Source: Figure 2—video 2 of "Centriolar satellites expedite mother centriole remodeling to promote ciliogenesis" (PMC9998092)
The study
The authors made mice lacking PCM1, a protein needed to form centriolar satellites (small membrane-less granules around centrosomes and the bases of cilia), and examined which tissues and ciliated cell types are affected, using mice and cultured cells.

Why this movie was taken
It is part of the examination of male fertility, since the sperm tail is a flagellum. It shows live sperm from Pcm1−/− (null) male mice in dilute methyl cellulose, a thickened medium. The caption says the sperm came from testes; the methods describe dissecting the epididymides and imaging in sealed capillary tubes, with 1% methyl cellulose. Single panel, greyscale transmitted light, with no fluorescent marker described. Companion movies show wild-type sperm in methyl cellulose and Pcm1−/− sperm in medium without it. The printed clock runs from 0 to 990 ms; many of the 199 frames are duplicates (about 100 distinct, so roughly 10 ms apart). No scale bar is visible in the frames seen. No label in the frames gives the genotype; it comes from the caption.

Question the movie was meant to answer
What do the sperm look like, including their heads and tails, and what movement, if any, do they show over about one second?

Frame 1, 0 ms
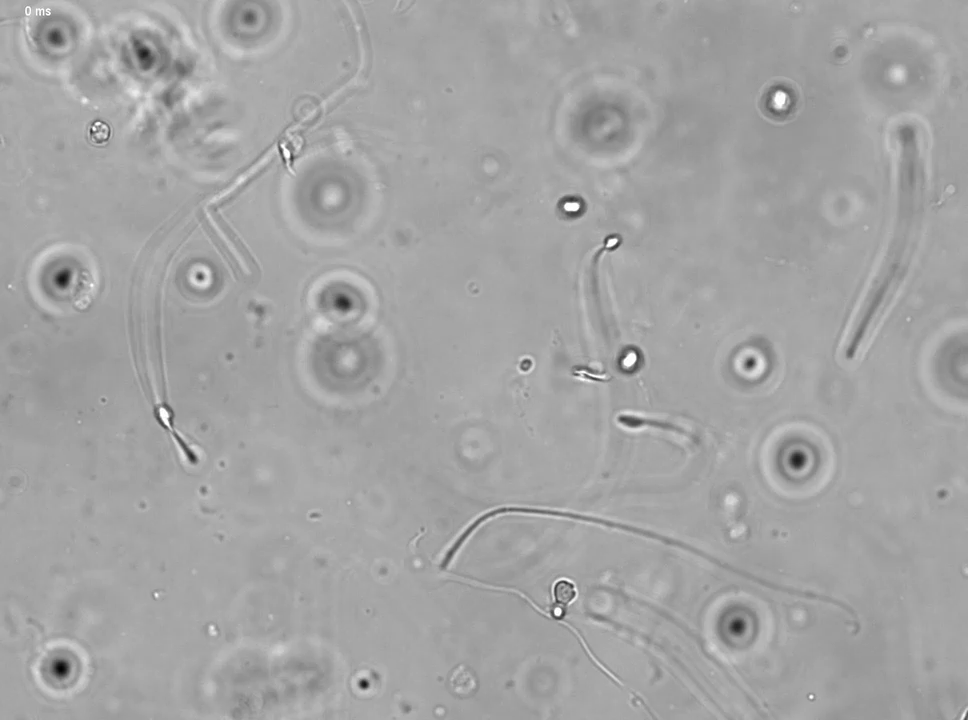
Mouse sperm carry a haploid nucleus packed into a sickle-shaped, hooked head, driven by a flagellum more than 100 µm long. In the flagellum, dynein motors slide the microtubule doublets of a 9+2 axoneme, and mitochondria wrapped around the midpiece help supply ATP. During spermiogenesis the axoneme grows from a centriole, while the microtubule manchette helps shape the nucleus. PCM1 scaffolds the satellites around centrioles, so its loss could disturb tail building, head shaping, or both; another Pcm1 knockout built normal 9+2 tails but had weak motility and more misshapen heads (PMC12203921). Methyl cellulose loads the flagellum with viscous drag, yet wild-type sperm in the companion movie beat about 11 times a second in it, so one second sampled every 10 ms should capture many cycles of a normal beat.

These Pcm1-null sperm look abnormal. One long flagellum has a thick proximal part, probably midpiece, tapering to a fine curled tip, yet no clear head sits on its thick end; a thick rod elsewhere also seems headless, though defocus may hide a head. Where an end can be seen, it is a slender dark club or a small refractile bead, not an obvious hook. On one sperm the bead lies between tail and club, so that bead is more likely retained cytoplasm than a head. One tail near the left bends at a sharp angle. Rounded bodies among them are probably immature germ cells, shed cytoplasm or debris. A single frame cannot say whether any tail beats, and sharp bends may partly reflect handling.

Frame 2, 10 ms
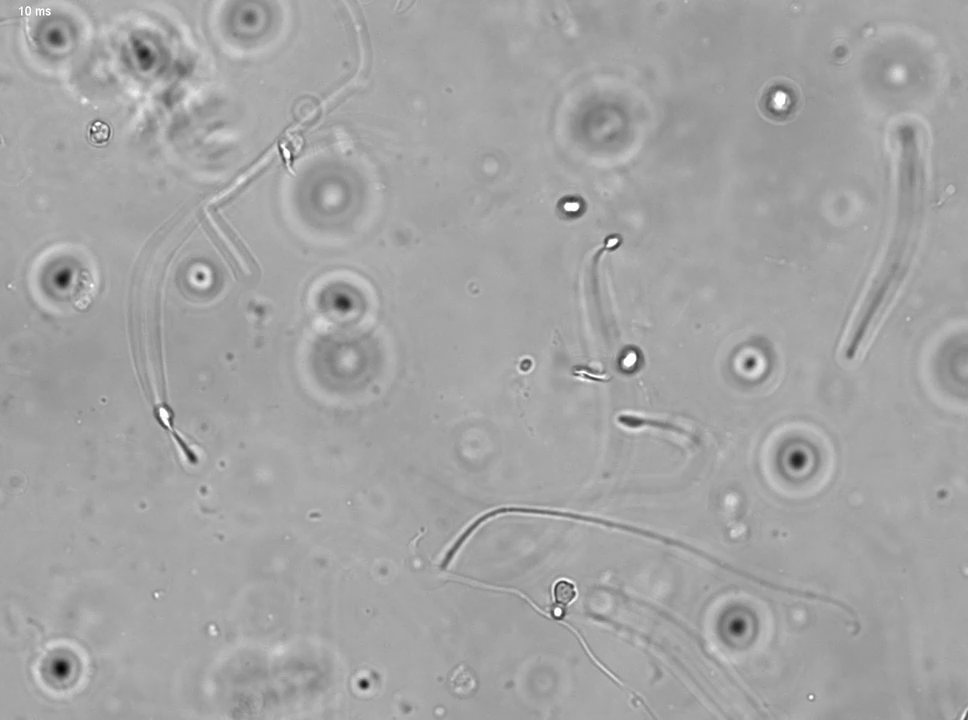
No sperm visibly moves over these 10 ms. The long flagellum keeps the same curve from its thick, apparently headless end to its curled tip, the sharply bent tail near the left keeps its angle, and the small-headed cells hold their positions.

A beat at 5–10 Hz would pass through only about a twentieth to a tenth of its cycle in this time. Vigorous bending should already shift the outer part of a tail, but a slow beat, a pause at the point of reversal, or strong drag from the methyl cellulose could hide it. The stillness therefore hints at inactive flagella without showing that dynein-driven sliding has failed. The rounded bodies around the sperm also appear to stay put, so any flow or drift is too slow to see over this interval, and any later change of tail shape would be easier to credit to the flagellum itself.

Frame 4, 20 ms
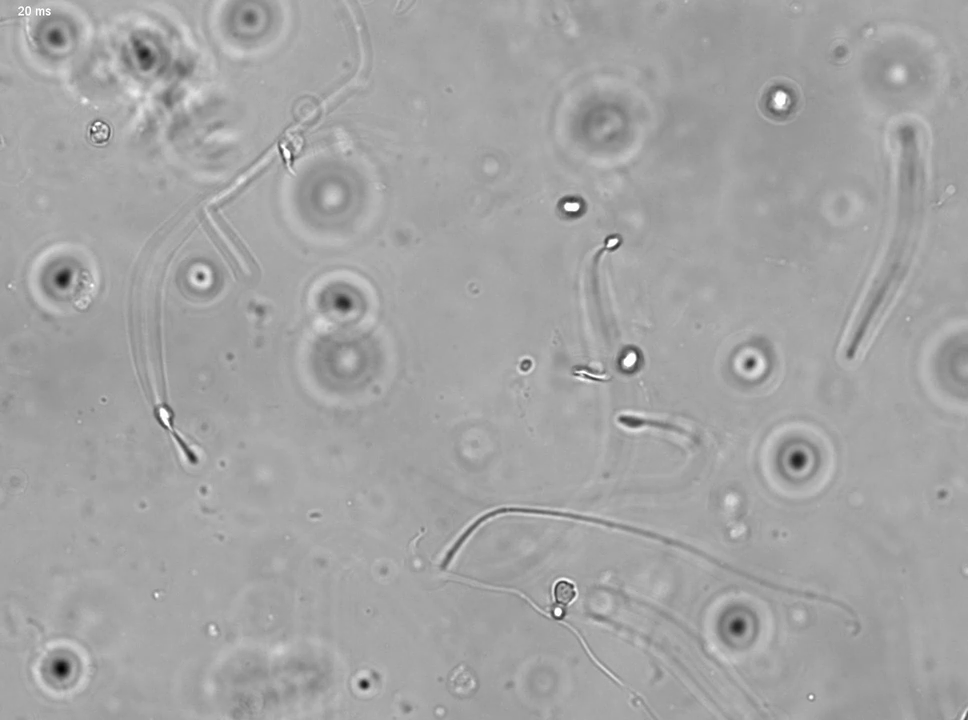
The flagella still show no bending: over 20 ms in total, the long tail keeps both its proximal arc and its curled tip, and the small-headed cells stay where they were. A 5–10 Hz beat would by now have run through about a tenth to a fifth of its cycle, so at least the fast, wide strokes of a vigorous sperm look unlikely here. Slow or small-amplitude beating remains possible.

The sharply angled tail near the left needs a caution. At its corner it meets a second, out-of-focus stretch of flagellum that curves down to a small refractile body, probably a head or retained cytoplasm. The angle could therefore be a folded tail or two overlapping cells, rather than one kinked axoneme. Either way the corner does not open or close, so it looks like a fixed shape, not a travelling bend driven by dynein.

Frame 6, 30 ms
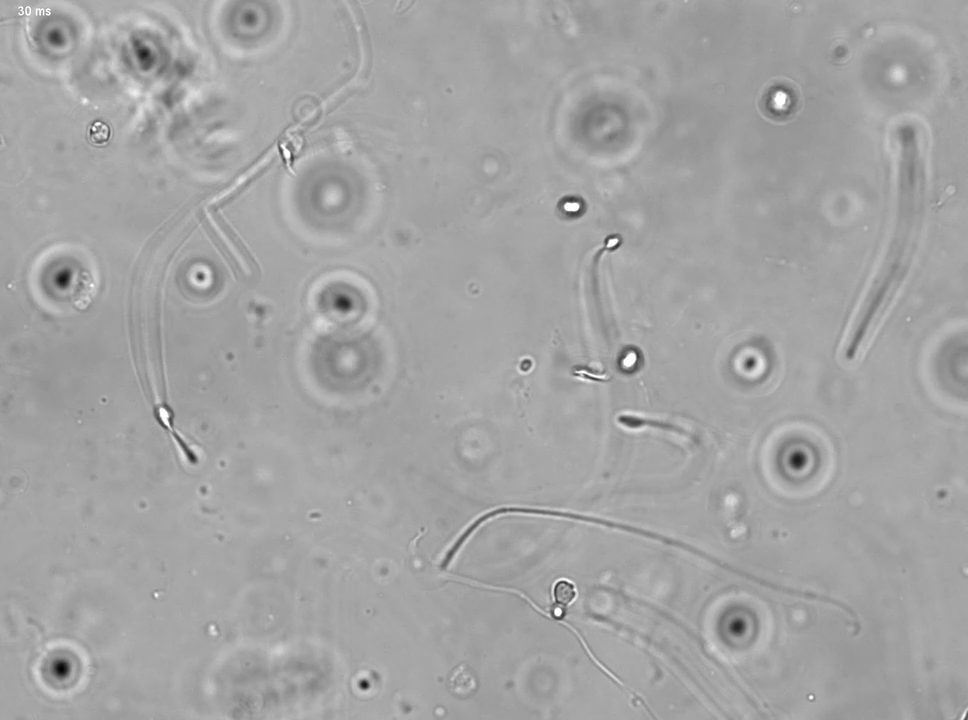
The flagella remain inactive over this interval. By 30 ms a 5–10 Hz beat would have covered about 15–30% of its cycle, yet neither the long tail nor the thin, wavy filament beneath it passes a bend along its length. Separate sperm do not normally beat in step, so a chance pause at stroke reversal is unlikely to explain stillness in all of them. Very slow beating is still possible, and stillness alone cannot distinguish a faulty axoneme from lack of ATP or cell death.

One sperm near the centre has a dark, club-shaped end, probably its head, and a tail that curves away and seems to loop back out of focus; that loop also holds its shape. Below the long tail, a rounded body sits beside a small refractile bead on the thin filament. It could be cytoplasm not shed during spermiogenesis, or just an adhering cell fragment.

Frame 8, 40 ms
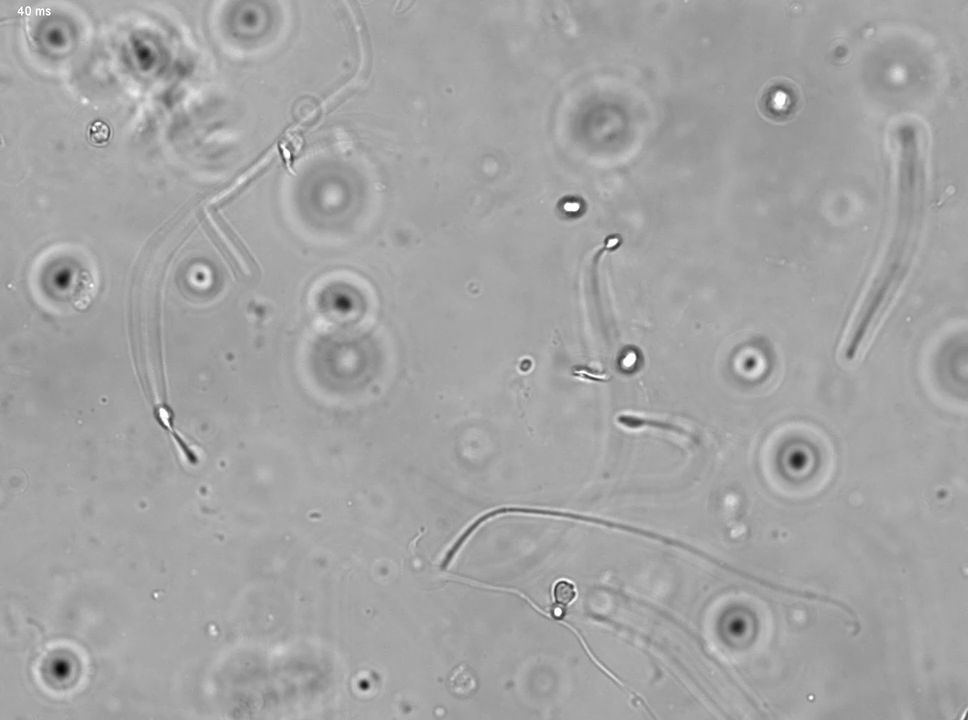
The flagella stay inactive, and the case against fast beating grows stronger. At 10 Hz, 40 ms is about two-fifths of a cycle, enough for a tail to swing most of the way to the opposite side. Yet the long tail keeps its proximal arc, and the sperm with the club-shaped end keeps its looped tail. No bend starts near a head or travels outward, so there is no sign of the alternating dynein activity that drives a beat. A beat of only one or two cycles per second, slowed by the viscous medium, could still escape notice.

The head shapes need caution. Mouse sperm heads are flattened, so one seen edge-on can look like a thin sliver, and the bright sliver near the centre could be such a head. The missing hooks may therefore partly reflect viewing angle, and because nothing rolls, no cell shows its other face.

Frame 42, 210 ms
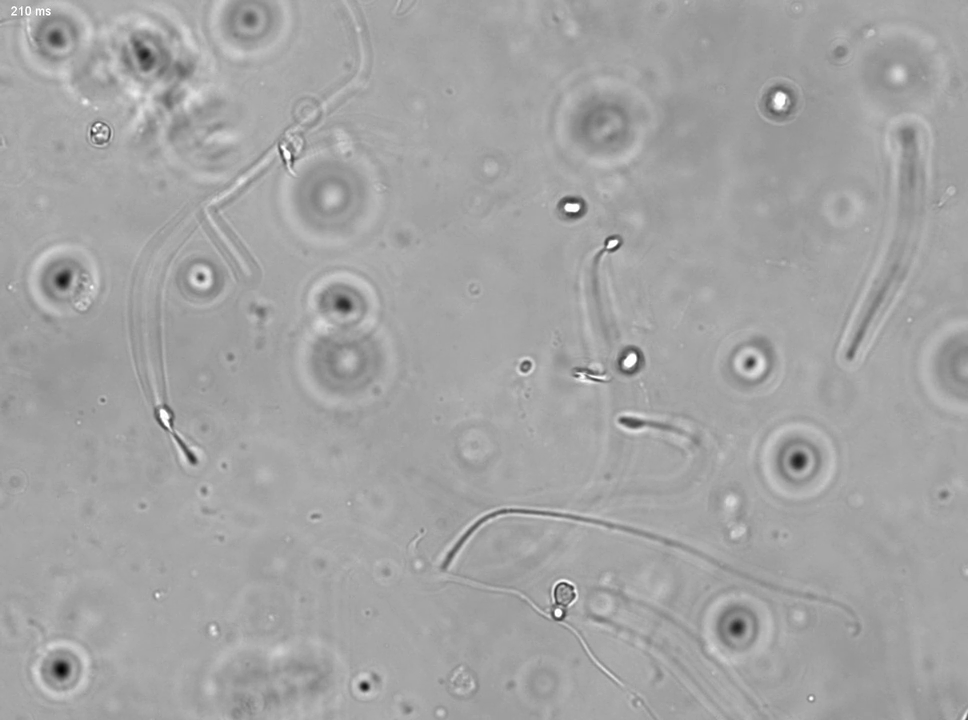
The flagella remain inactive, and the slow-beat loophole is closing. By 210 ms a 5 Hz beat would have completed about one cycle and a 10 Hz beat about two; even a 1-2 Hz beat would have covered a fifth to two-fifths of one. Yet the long tail keeps its proximal arc and curled tip, and the angled and looped tails keep their shapes. They also hold still from 170 to 210 ms, so they have not simply been caught again at the same point in a stroke.

Sperm, rounded bodies and specks have all begun a very slow shift in roughly the same direction, which is drift and not swimming. The small bright sliver near the looped sperm is changing its outline, as a loose head or fragment would if it were turning passively, and granules inside a small vacuolated body jostle, probably by Brownian motion. The medium therefore lets small objects move and has not locked everything in place. The held curves are probably passive shapes of unpowered or stiff flagella. Whether the axoneme is misbuilt or lacks ATP, or the cells are dead, would need electron microscopy, viability staining or ATP reactivation of demembranated sperm.

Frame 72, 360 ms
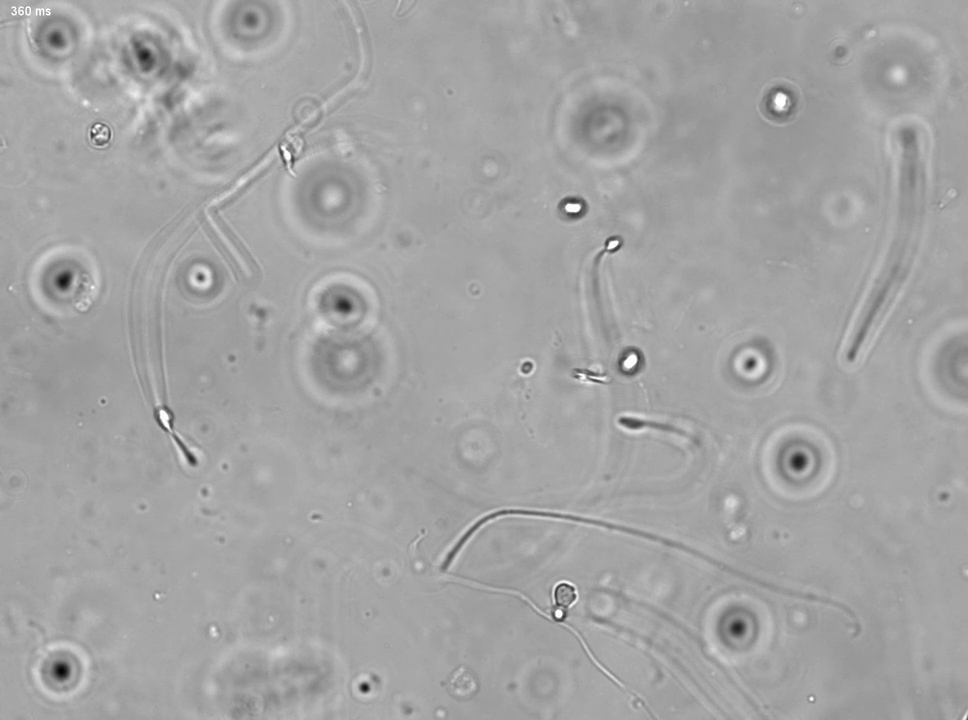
The flagella are still inactive at 360 ms, which now limits even slow beating. By this time a 2 Hz beat would be about 70% through its cycle and a 1 Hz beat over a third, yet the long tail keeps its arc and curled tip, and the looped tail its loop. The tails also hold their shape in close succession from 320 to 360 ms. The slight displacement is shared with the rounded bodies, so it is drift, not swimming. The bright sliver near the looped sperm has turned further, without any repeated stroke.

The angled sperm offers a morphological clue. A small refractile body with a pointed tip lies on its thick rod, but the rod continues past it, out of focus, to a second, gentler angle. The body is therefore not at the visible end of this tail; it could be retained cytoplasm, or the head of another cell lying across it. At the sharp corner a short segment turns back abruptly, beside the out-of-focus curved tail. This could be a true fold: in Odf4-null mice most tails hairpin around a retained droplet, but even control sperm from the caput and corpus epididymis are bent in nearly 80% of cases (PMC9941515). A fold would thus not by itself point to PCM1, and overlap or handling damage remain possible. Stillness alone still cannot tell axonemal failure from energy loss or death.

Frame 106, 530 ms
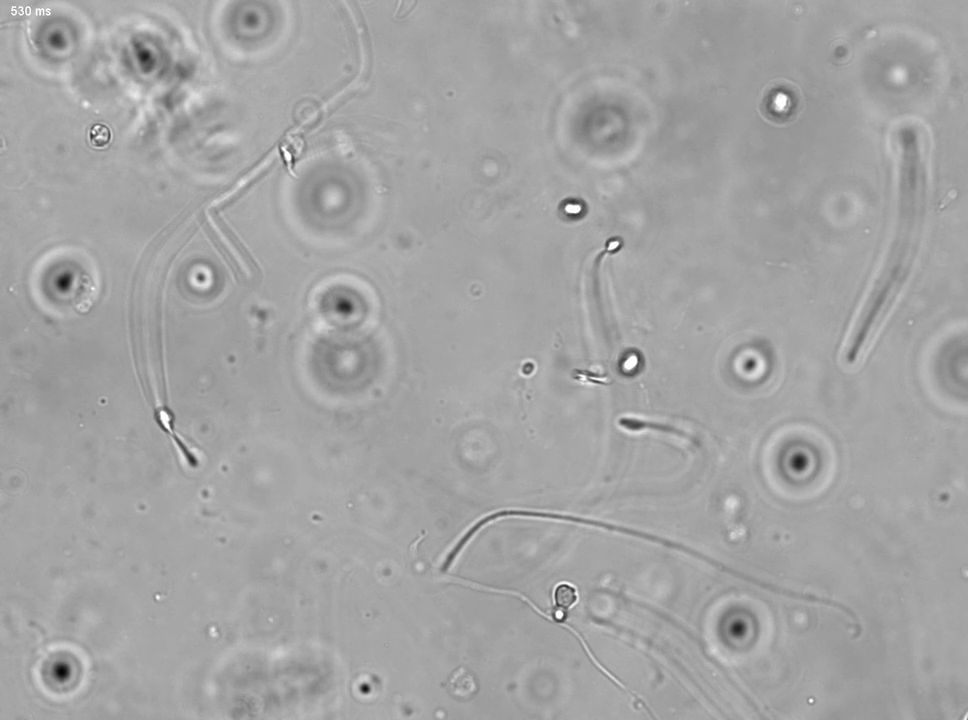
The flagella are still inactive at 530 ms, so even slow beating now looks unlikely. A 2 Hz beat would have completed a full cycle and a 1 Hz beat about half of one, when its bends should have reversed. Yet the long tail keeps its arc and curled tip, and the angled and looped tails are unchanged, including in close succession from 490 to 530 ms. Sperm and rounded bodies alike have shifted slightly in roughly the same direction, which is drift, while no sperm advances past its neighbours.

Morphology adds one point. The out-of-focus tail at the left ends in a refractile bead, and a dark, narrow club extends beyond it, resembling the club-shaped end of the looped sperm. The club may be a slender, misshapen head with retained cytoplasm at its neck, as could follow from faulty manchette shaping; in another Pcm1 knockout, spermatid manchettes became abnormally long (PMC12203921). A flattened head seen edge-on remains an alternative.

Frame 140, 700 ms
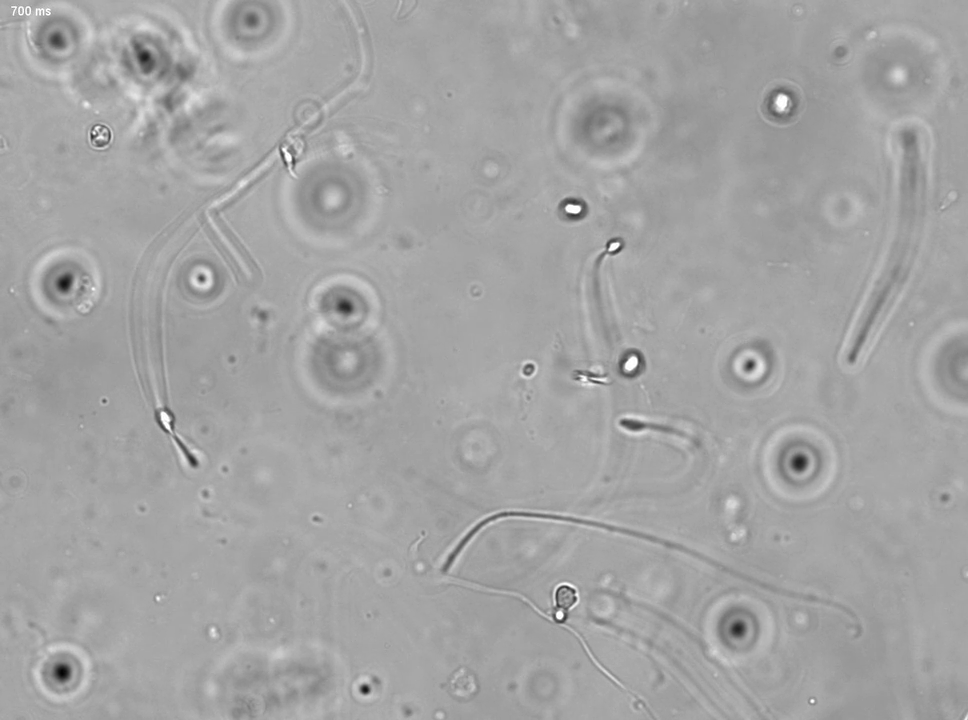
The flagella remain inactive at 700 ms. A 1 Hz beat would now be about 70% through its cycle, past the half-cycle point where its bend should have reversed, yet the long tail keeps its arc and curled tip and the angled and looped tails are unchanged. Sperm and nearby rounded bodies shift very slightly together, so drift explains that displacement better than propulsion. Only extremely slow, tiny or intermittent bending could still be missed.

The held curves do not identify the fault. In other sperm, sudden ATP loss can lock dyneins onto neighbouring doublets in rigor and freeze a bend. Mouse tails can also hold a resting curve, because outer dense fibres and a fibrous sheath stiffen them. Either could apply here, as could a misbuilt axoneme. The medium alone is an unlikely cause: in the wild-type companion movie, also in methyl cellulose, hook-headed sperm swim across the field while their tails beat at about 11 Hz, which would be seven or eight cycles in the time these tails have stayed still. Harm during this particular preparation is not excluded.

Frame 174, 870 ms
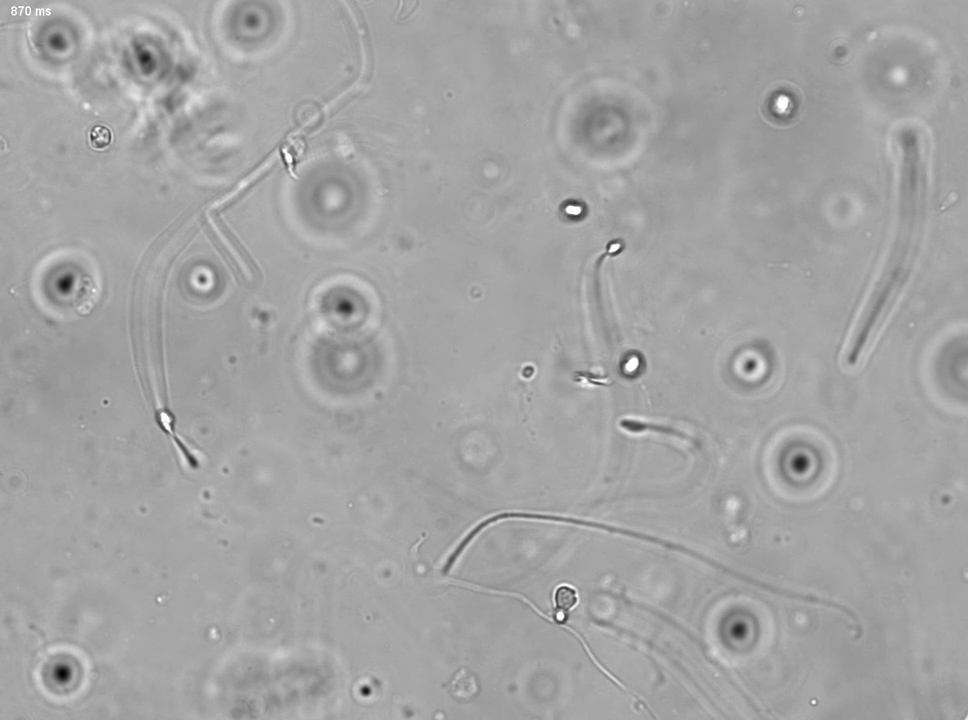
The flagella in focus are still inactive at 870 ms, almost a full cycle of even a 1 Hz beat. The long tail keeps its arc and curled tip, the angled and looped tails are unchanged, and the slight shared shift of sperm and rounded bodies is again drift.

A very faint, out-of-focus fan of lines beside the refractile body on the angled rod is a little clearer than before. Its lines keep their spacing and move only with the shared drift, so it shows a slow change of focus in a passive filament, debris or diffraction pattern, not a beating tail.

The long tail is nearly as long as a wild-type tail in the companion movie, if the magnifications match, so loss of PCM1 did not prevent flagellar elongation in this cell; whether its axoneme is intact is unseen. The sperm's source also matters. Mouse sperm from the caput epididymis are immotile and gain motility by the cauda (PMC8549708), so immaturity could explain stillness. Yet the wild-type sperm, captioned as coming from the same source, swim vigorously, so site of collection alone is a weak explanation unless null sperm mature late or were taken from a more proximal region.

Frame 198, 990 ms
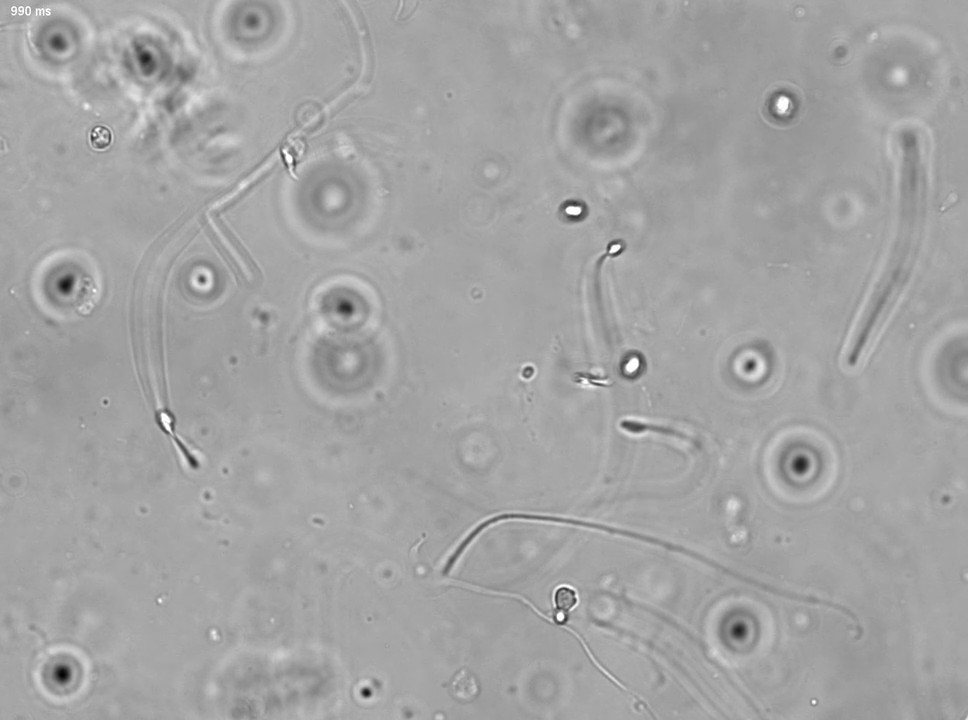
The flagella that can be followed finish the recording without a beat. At 990 ms even a 1 Hz beat would have completed essentially one cycle, and a wild-type tail about eleven, yet the long tail keeps its arc and curled tip, and the angled and looped tails hold their shapes through the last 40 ms. Apart from slow drift, the followed tails show less than a thousandth of their length of rapid sideways movement; a wild-type tail sweeps about a tenth. No sperm advances past its neighbours, and the faint fan beside the angled rod stays passive.

Stillness accompanies abnormal form: slender clubs or compact ends instead of hooks, and a long tail with no visible head on its thick end. One guess links the missing head to the neck: proteins of its connecting piece, derived from pericentriolar material, hold the head on, and their loss gives headless sperm (PMC12901780). Poor delivery of centriolar proteins without PCM1 could weaken that joint. The tail itself need not be misbuilt, since another Pcm1 knockout kept 9+2 axonemes while motile sperm fell from 90% to 38% (PMC12203921), and at least one null tail beats in the companion movie without methyl cellulose. Breakage during preparation could also detach heads, and a one-second clip cannot exclude intermittent motility, cell death or immaturity.

